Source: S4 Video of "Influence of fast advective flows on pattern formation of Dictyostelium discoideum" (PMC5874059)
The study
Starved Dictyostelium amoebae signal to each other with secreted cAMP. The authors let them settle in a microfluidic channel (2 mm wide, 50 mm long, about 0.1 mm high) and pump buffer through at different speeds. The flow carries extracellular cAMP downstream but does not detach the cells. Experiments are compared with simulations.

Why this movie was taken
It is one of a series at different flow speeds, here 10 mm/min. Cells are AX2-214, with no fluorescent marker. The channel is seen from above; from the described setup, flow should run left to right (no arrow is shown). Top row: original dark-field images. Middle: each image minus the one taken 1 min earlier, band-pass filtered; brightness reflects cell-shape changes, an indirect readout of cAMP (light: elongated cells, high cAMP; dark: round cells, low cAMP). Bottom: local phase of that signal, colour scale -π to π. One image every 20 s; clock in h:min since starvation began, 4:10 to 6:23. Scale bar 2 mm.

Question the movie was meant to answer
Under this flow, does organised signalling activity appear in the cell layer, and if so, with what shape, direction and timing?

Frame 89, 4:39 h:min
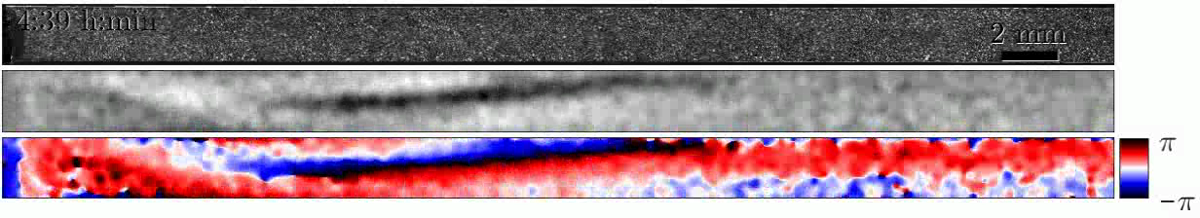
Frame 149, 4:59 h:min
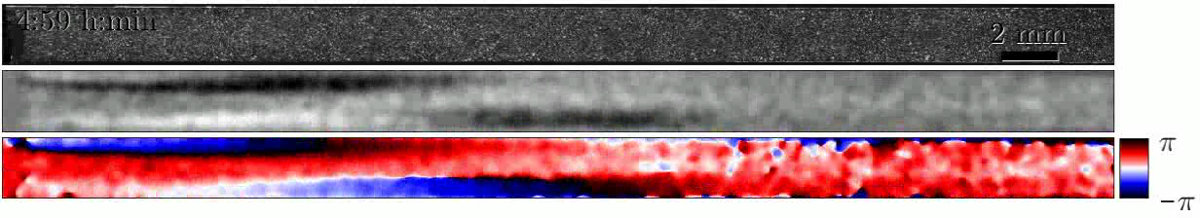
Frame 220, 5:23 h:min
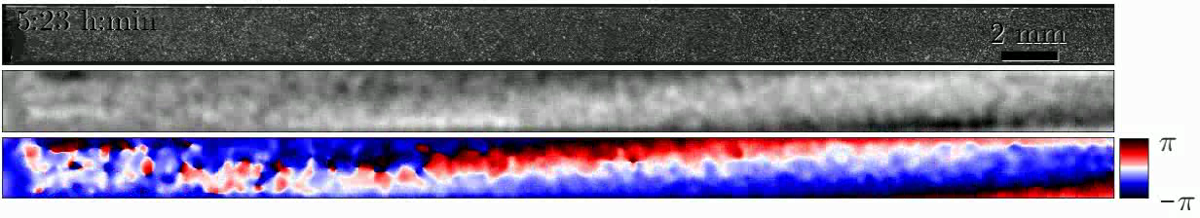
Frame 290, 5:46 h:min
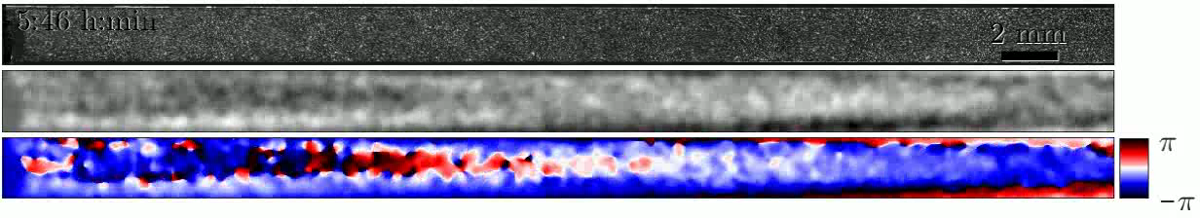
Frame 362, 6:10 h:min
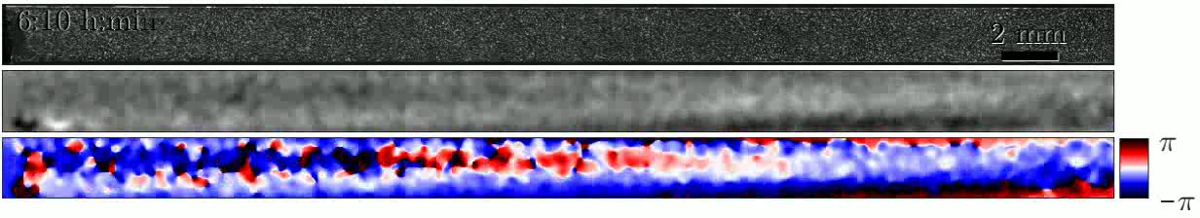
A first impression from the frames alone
Two separate waves round off into blunt closed arcs at the same time. At frame 195 (5:14) two arcs are in the channel together, with tips roughly 10 mm and 32 mm from the inlet and a narrow rounding tail ahead of the upstream tip. Pulses before and after are long slanted bands. A pulse carried at 10 mm/min on a 6 min rhythm would be about 60 mm ahead of the next, so both should not fit in the visible 40 mm. The downstream tip, if it is the band ending near 20 mm at 5:10 (frame 183), averaged only about 3 mm/min, so slowing probably began before the arcs were noticed. The simplest inference is that the buffer slowed for several minutes and the wave shape relaxed toward pure relay. If so, lengthwise stretching is reversible within one pulse and wave shape reports local flow speed. A temporary change in cell excitability is less likely, because two distant waves change together.

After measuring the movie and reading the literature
Two distant amoeba signal waves slow together
In one event of about four minutes, two signalling waves more than 20 mm apart slowed to the same speed and became blunter, most likely because the buffer flow briefly dropped, although no flow record exists to prove it.

No test here measures the buffer flow: there is no pump log, bead or dye record, so the cause below is inferred.

Starved Dictyostelium cells relay pulses of cAMP while buffer carries the signal downstream. At the stated 10 mm/min, pulses normally sweep the 40 mm field as long slanted bands. Near 5:14 two blunt arcs share the channel, and the reader proposed that the buffer had slowed.

The arcs are real. In frames 190-200 the upstream tip moves from 7.3 to 14.1 mm and the downstream tip from 29.5 to 36.5 mm: 2 of 2 fronts, about 22 mm apart, cover the same distance at about 2 mm/min. Frames 189-196 are the slowest interval of the movie in both halves. Both fronts flatten as they slow; the downstream ridge spreads over 4.8 mm in half the width at frame 188 but 1.7 mm across the whole width at 200. The image did not shift. Agreement is not perfect: at frames 199-200 cross-correlation gives about 2.4 upstream and 1.5 downstream.

Two more stalls were found, with one front measured in each. In S4, frames 229-245, a front almost stops at 22-24 mm, an arm creeps upstream at about 0.5 mm/min, and the next pulse passes normally. S3 stalls and recovers at frames 178-192; S5 does not. So 1 of 2 constant-flow movies repeats a stall, none repeats the twin arcs, and synchrony was measured in 1 of 3 stalls. The scan does not show the second S4 stall downstream, where few fronts were present, and frames 85-92 were slower upstream only. Under set flows of 3-4 mm/min, S12 shows similar twin arcs by eye.

A temporary fall in bulk flow, to roughly 1-2 mm/min, explains the main event best (0.85). A channel-wide change in the cells is not excluded, but must give two distant fronts one speed and reverse in minutes. Pump, bubble and compliant line cannot be told apart.

Shortening within one pulse is seen in 2 of 2 fronts. Reversibility is not: the same arc re-stretching was followed in 0 of 2.

The source paper reports that speed and shape depend on flow and that deliberate switches slow waves at once. It calls the flow constant and no mention of this episode was found. Figs 15, 16 and the model figures were not opened. What is left as new is one undescribed episode within a nominally constant run; its main use is practical, to leave these minutes out of constant-flow statistics.

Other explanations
1) Channel-wide change in excitability or phosphodiesterase. For: could act everywhere; no flow record excludes it. Against: must give two distant fronts one speed and reverse in minutes. About 0.08. 2) Local obstruction or boundary at 22-23 mm. For: both single-front stalls (S4 second, S3) lie near there. Against: the main event slows fronts at 10 and 32 mm; later pulses cross 23 mm normally. About 0.02. 3) Processing artefact (1-min difference, band-pass, coding, clock). Against: seen in the middle panel without Hilbert phase; no registration jump. About 0.02. 4) Two independently started waves with shape set by initiation site. For: the paper reports that site sets shape, and frames 85-92 show one-sided slowness. Against: equal displacement of both fronts. About 0.03.

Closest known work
PMC5874059 (opened; nearest): waves slow and narrow when flow is cut and lengthen as flow rises; its switched experiments were deliberate and at 0-4 mm/min. Left as new: one undescribed episode at nominal 10 mm/min in which two fronts shorten within one pulse. PMC7231304 (opened): syringe-pump flow is commonly unstable at low rate and bubbles act as capacitors; a possible cause, but no cells and no minute-long stalls seen in the passages read. PMC10673418 (search abstract only): compliant PDMS slows flow response. PMC6408547 (search abstract only): spontaneous centres. PMC5378403 read was refused (no calls left). The cited earlier flow-driven-wave papers (refs 15-17, 29) were not found by search and not read.

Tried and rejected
Jump, drift or clock artefact: rejected by registration and a consistent clock. Raw frame differences: dominated by a 12-frame codec pattern. Width-averaged space-time plot alone: hides slanted waves. An earlier slow stretch (about frames 80-92): slow in the upstream half only, so not counted as a flow drop. Medians after about frame 290: too noisy. Tracks of arcs after frame 201 and of the second stall after about frame 235 jump between features. Not run: S12 front shape against set flow, second-front speed in S3, particle tracking, S14.

